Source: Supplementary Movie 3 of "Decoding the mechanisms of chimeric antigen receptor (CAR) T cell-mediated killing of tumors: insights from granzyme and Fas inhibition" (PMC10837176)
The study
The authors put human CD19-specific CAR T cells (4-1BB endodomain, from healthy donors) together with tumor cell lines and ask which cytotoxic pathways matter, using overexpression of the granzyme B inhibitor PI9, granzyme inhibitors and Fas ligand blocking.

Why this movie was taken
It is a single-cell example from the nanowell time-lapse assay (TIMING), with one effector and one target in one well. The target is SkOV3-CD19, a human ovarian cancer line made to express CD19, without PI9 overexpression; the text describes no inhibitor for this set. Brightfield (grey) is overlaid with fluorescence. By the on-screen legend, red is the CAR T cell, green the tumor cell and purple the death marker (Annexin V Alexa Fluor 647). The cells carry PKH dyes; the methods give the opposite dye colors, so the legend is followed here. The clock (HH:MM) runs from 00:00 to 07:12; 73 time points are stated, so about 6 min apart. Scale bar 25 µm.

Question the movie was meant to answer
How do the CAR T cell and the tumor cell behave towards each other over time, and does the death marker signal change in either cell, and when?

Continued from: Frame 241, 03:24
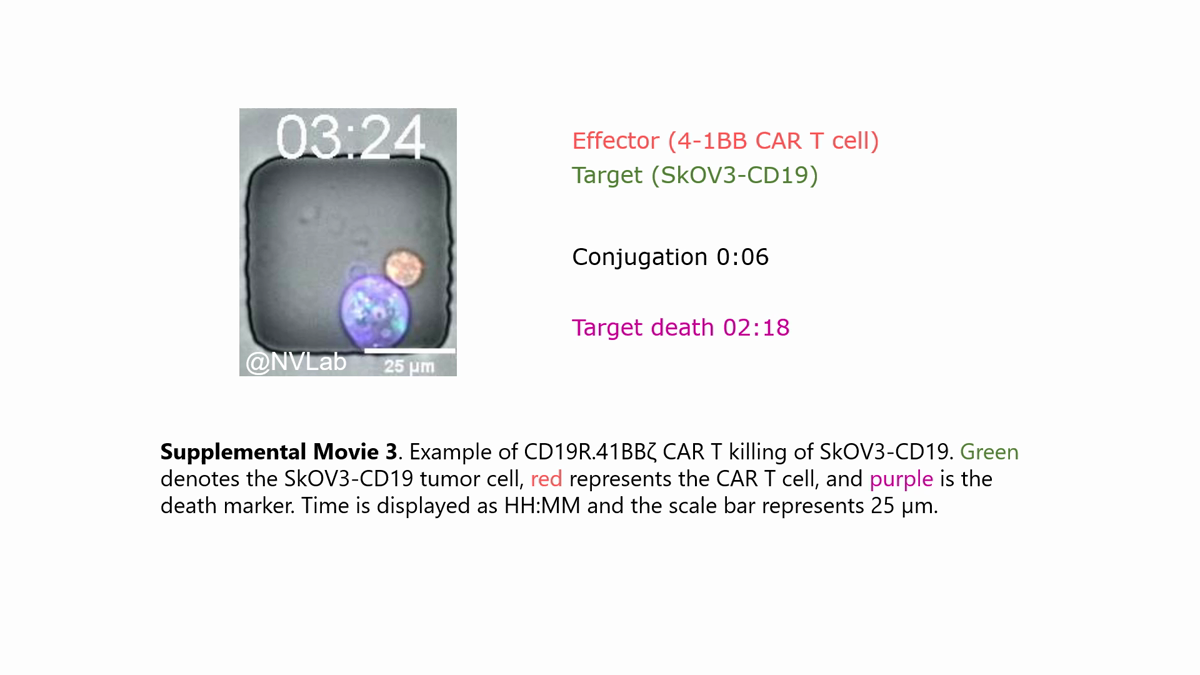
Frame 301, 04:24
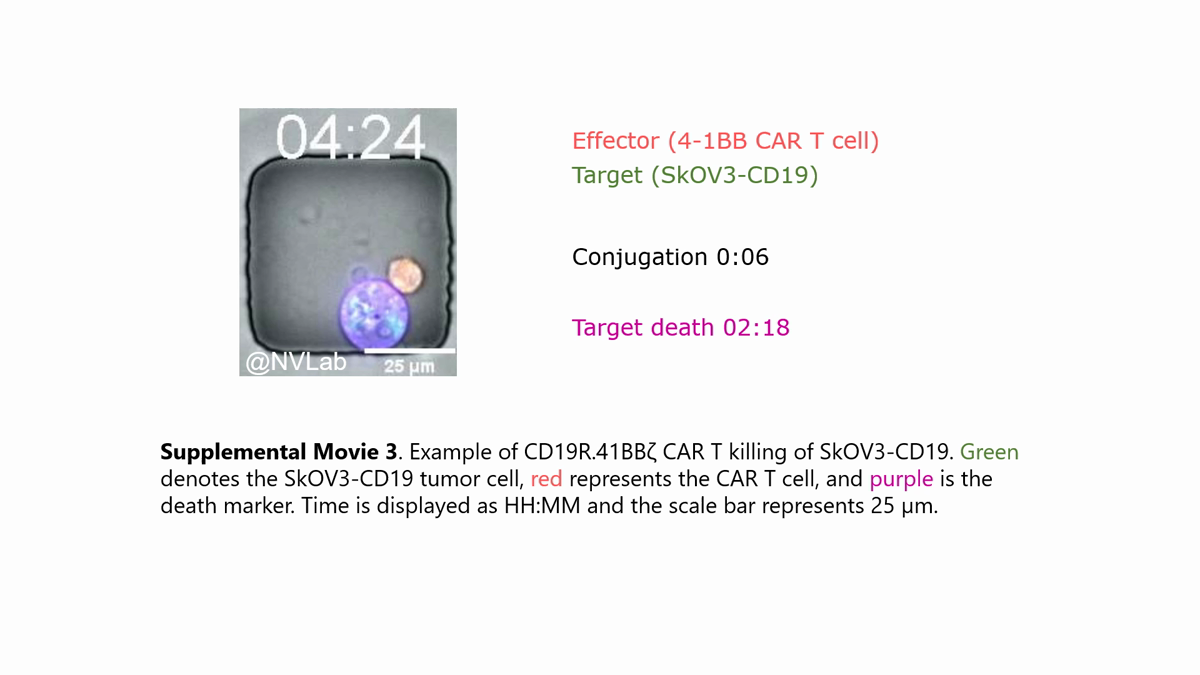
The tumor corpse has stopped ballooning but is still gaining death marker, while the CAR T cell stays active beside it. From 03:24 to 04:24 the corpse holds a nearly spherical outline about 20 µm across, so water entry has probably come into balance. A membrane now permeable to larger solutes would explain this, since the osmotic drive would fade, but slow swelling of a sealed membrane is not excluded. Annexin V signal rises by roughly 30% over this hour, at the rim and across the interior alike, so more phosphatidylserine is still becoming accessible, perhaps on inner membranes as the marker gets in. Tumor dye keeps much the same patches around clear, vacuole-like compartments, so the internal layout changes little. The pale vesicle keeps its place at the margin, so it is probably tethered.

The T cell stretches partly over the corpse at 03:30, moves about 9 µm down its flank and lies there as a rod about 16 µm long at 03:36, and is compact again by 03:42. It extends fine projections around 04:00–04:12, then rounds. These are probably actin-based protrusions or retraction fibers, consistent with a living cell probing its surroundings. It keeps close contact without clear Annexin V signal; residual CD19 or simple adhesion could hold it, and no renewed killing can be inferred.

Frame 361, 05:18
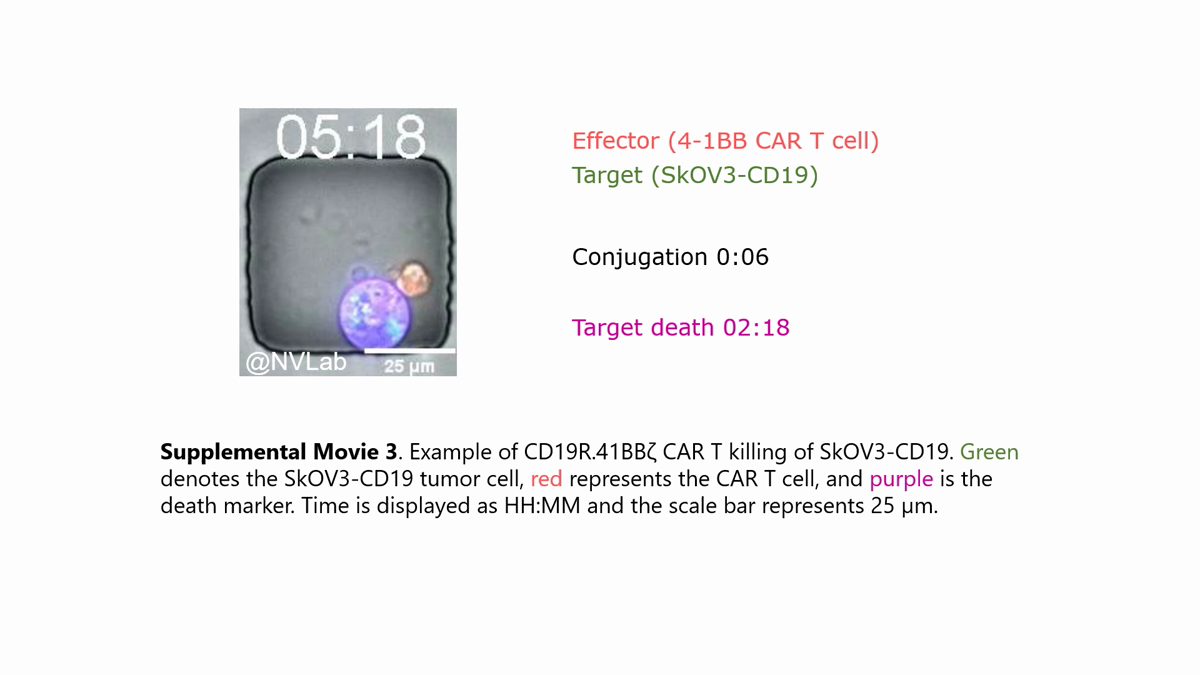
The CAR T cell keeps remodelling its shape but goes almost nowhere, so it looks alive and loosely held at the tumor corpse rather than migrating off. It pushes out a short point away from the corpse at 04:30, compacts by 04:42, elongates outward at 04:54–05:00, then shortens again. By 05:18 its body sits about 2 µm farther along the corpse's flank, with a pale, ruffled membrane fold left on the corpse side. This is probably a trailing protrusion or a small bleb; cycles of actin protrusion and myosin contraction with little net polarity would explain the pattern. Without clear Annexin V signal on the T cell, there is no evidence that it is dying.

The corpse holds at about 19–20 µm with Annexin V throughout, which supports a settled volume. One clear vacuole-like compartment is no longer distinct and the dyed patches have shifted slightly, so the interior is less static than I suggested, through slow breakdown, drift or focus. The pale vesicle remains attached or tethered.

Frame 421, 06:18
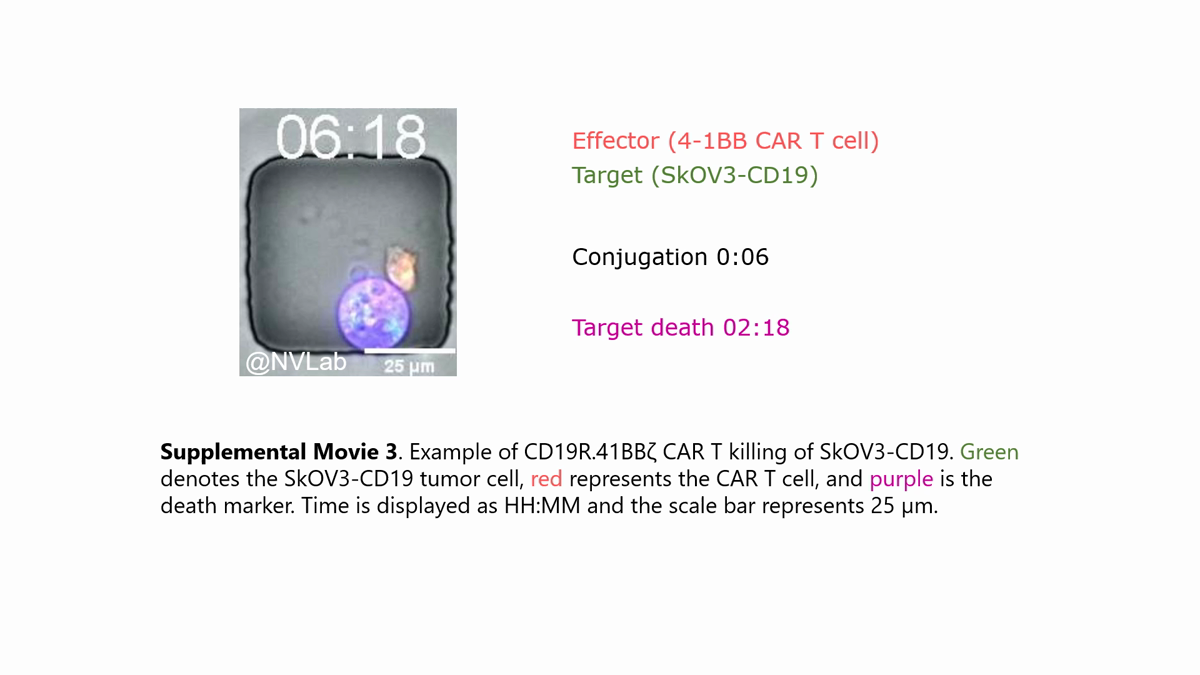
The CAR T cell is still actively motile but cannot hold one direction, so it patrols a short stretch of the tumor corpse instead of leaving. At 05:24 it makes the longest reach of this interval, stretching to about 18–20 µm with one end on the corpse and a thin-tipped front pointing into the open well. By 05:30 it has shortened, about 5 µm along the corpse's margin from where it began. It rounds up by 05:42, then stretches to roughly 15 µm at 05:48, again with one end on the corpse and the other reaching away. It shortens by 06:00, points a pale protrusion back along the corpse's flank at 06:12, and by 06:18 is elongated again, its ruffled end facing the open well.

Such reversals within 6 minutes suggest that the actin-rich front repeatedly collapses and re-forms elsewhere. The corpse barely moves, so the T cell's own crawling explains this better than target rotation. Adhesion at the corpse-side end, perhaps through residual CD19, could keep pulling it back. It shows no clear Annexin V signal of its own, arguing against T-cell death.

The corpse keeps its size, Annexin V signal and attached vesicle, with only slight internal shifts, so its volume remains settled.

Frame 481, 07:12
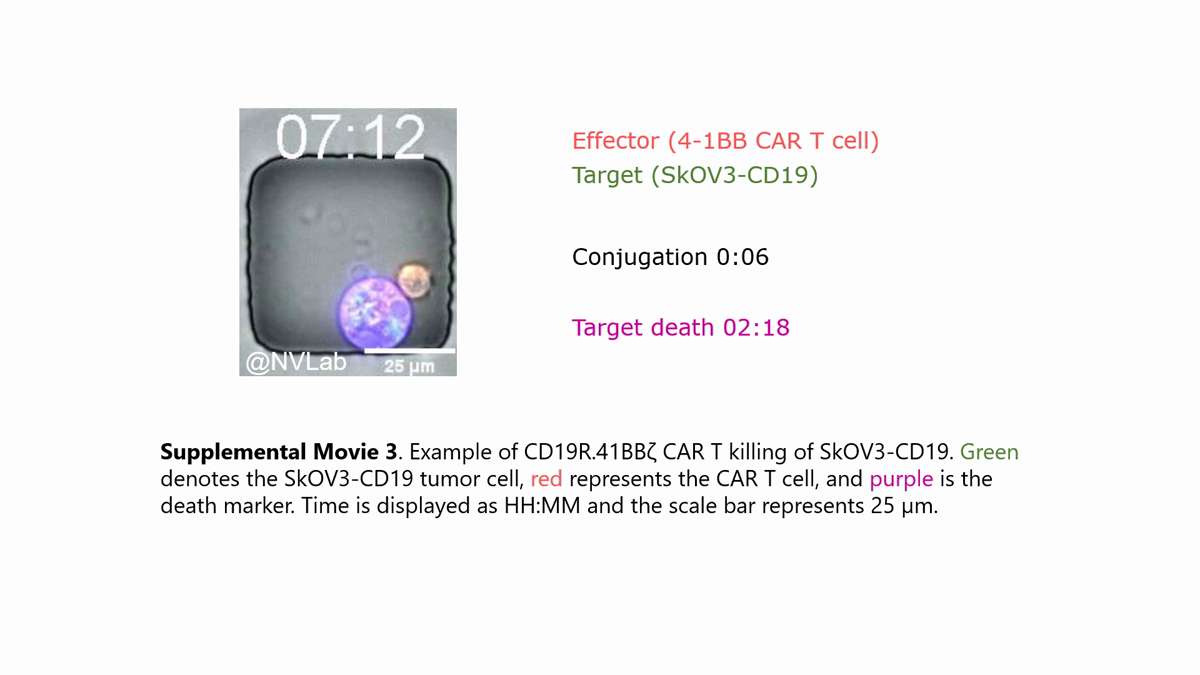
The CAR T cell makes one more excursion, then loses its polarized shape and settles into a quieter state against the tumor corpse. It slides about 7 µm along the corpse's flank by 06:30 while shortening, and another 7 µm by 06:36, when it lies ragged-edged between the corpse and the well wall. It reverses at once, coming back about 5 µm by 06:42, then stays nearly round, 9–10 µm across, to 07:12. Over those last 30 minutes it creeps back a further 6 µm or so, with small projections at its edge. Actin protrusion has probably become too weak or scattered to drive fast crawling, so passive rolling could contribute. Early stress is possible, but the cell is intact and Annexin V-negative, so it shows no detectable death.

The corpse stays 20–21 µm across with Annexin V throughout and its vesicle attached. A clear round compartment is distinct again near the T-cell side, so its earlier loss may have been focus or rotation rather than breakdown.

Over seven hours, only the target acquires clear Annexin V signal, after sustained contact and blebbing. This fits contact-dependent killing that spares the effector, without identifying the pathway.

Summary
A CAR T cell recognizes surface CD19 directly and can kill by perforin–granzyme delivery or Fas ligand; neither is labelled here. The pair starts apart and Annexin V-negative at 00:00 and is in contact by 00:06. The tumor cell first spreads on the floor, reaching its widest at about 00:42, draws in at 00:48, then is rounded and blebbing by 00:54, probably because caspases drive actomyosin contraction. Annexin V appears faintly at 01:24 and clearly by 01:30, so phosphatidylserine has become exposed or accessible. The T cell loosens its contact at 01:36, moves off briefly and is back against the target by 02:06, when swollen lobes surround the target's Annexin V-positive core. Between 02:12 and 02:24 most lobes vanish, Annexin V signal doubles and covers the body, which then rounds into a balloon about 20 µm across that persists to 07:12. Annexin V keeps rising for some two hours more before levelling off. This suggests apoptosis passing into a lytic or leaky stage. The T cell keeps changing shape and making short excursions beside the corpse, becomes rounder and quieter after 06:42, and shows no detectable death.

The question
For this pair, the movie clearly answers how the cells behave and which one gains death marker. The T cell makes contact by 00:06, stays attached while the target blebs (00:54), separates narrowly at 01:36, and mostly remains at or near the corpse to 07:12. The target's Annexin V signal is absent at 00:00, clear at 01:30, and covers the body from 02:24. The authors' 02:18 label therefore marks a later stage than first detection. The T cell has no clear Annexin V signal at 04:24 or 07:12, though overlap hides it at 02:12–02:18. The killing pathway is not answered. In the authors' companion movie of a PI9-overexpressing SkOV3-CD19 cell, the target also blebs and dies, but more slowly: blebs appear at 01:42, 90 minutes after labelled contact, against 48 here. One pair each, and no CD19-negative pair, cannot prove causation.

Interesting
1. The target blebs about 30 minutes before Annexin V is detectable, and the companion PI9 target shows the same order with a longer delay. Cortical contraction may precede phosphatidylserine exposure, or the marker may be too insensitive early on. I am confident of the order, not the cause. A caspase-3 reporter with a brighter phosphatidylserine probe, with and without ROCK inhibition, would test this.

2. The blebbed target becomes a compact body, then a stable balloon with clear internal compartments; the companion target also ends as an Annexin V-covered balloon. Pores, perhaps of gasdermin E, might admit water while the membrane retains large molecules, and gasdermin E makes other dying cells balloon [PMC5216131]. The shape change is clear; the mechanism is a guess. Gasdermin E knockout, small and large impermeant dyes, and osmotic protectants would separate pores from rupture.

3. The T cell lingers about five hours beside the corpse, whereas in the companion movie it leaves and stays mostly apart. Residual CD19 or exposed phosphatidylserine may hold it, or chance may leave it nearby; a small well alone does not force contact. Persistence is clear, but its cause is very uncertain. CD19 blockade after death, CD19-negative corpses, larger wells, calcium reporters and a fresh second target would show whether it is tethered, signaling or still able to kill.

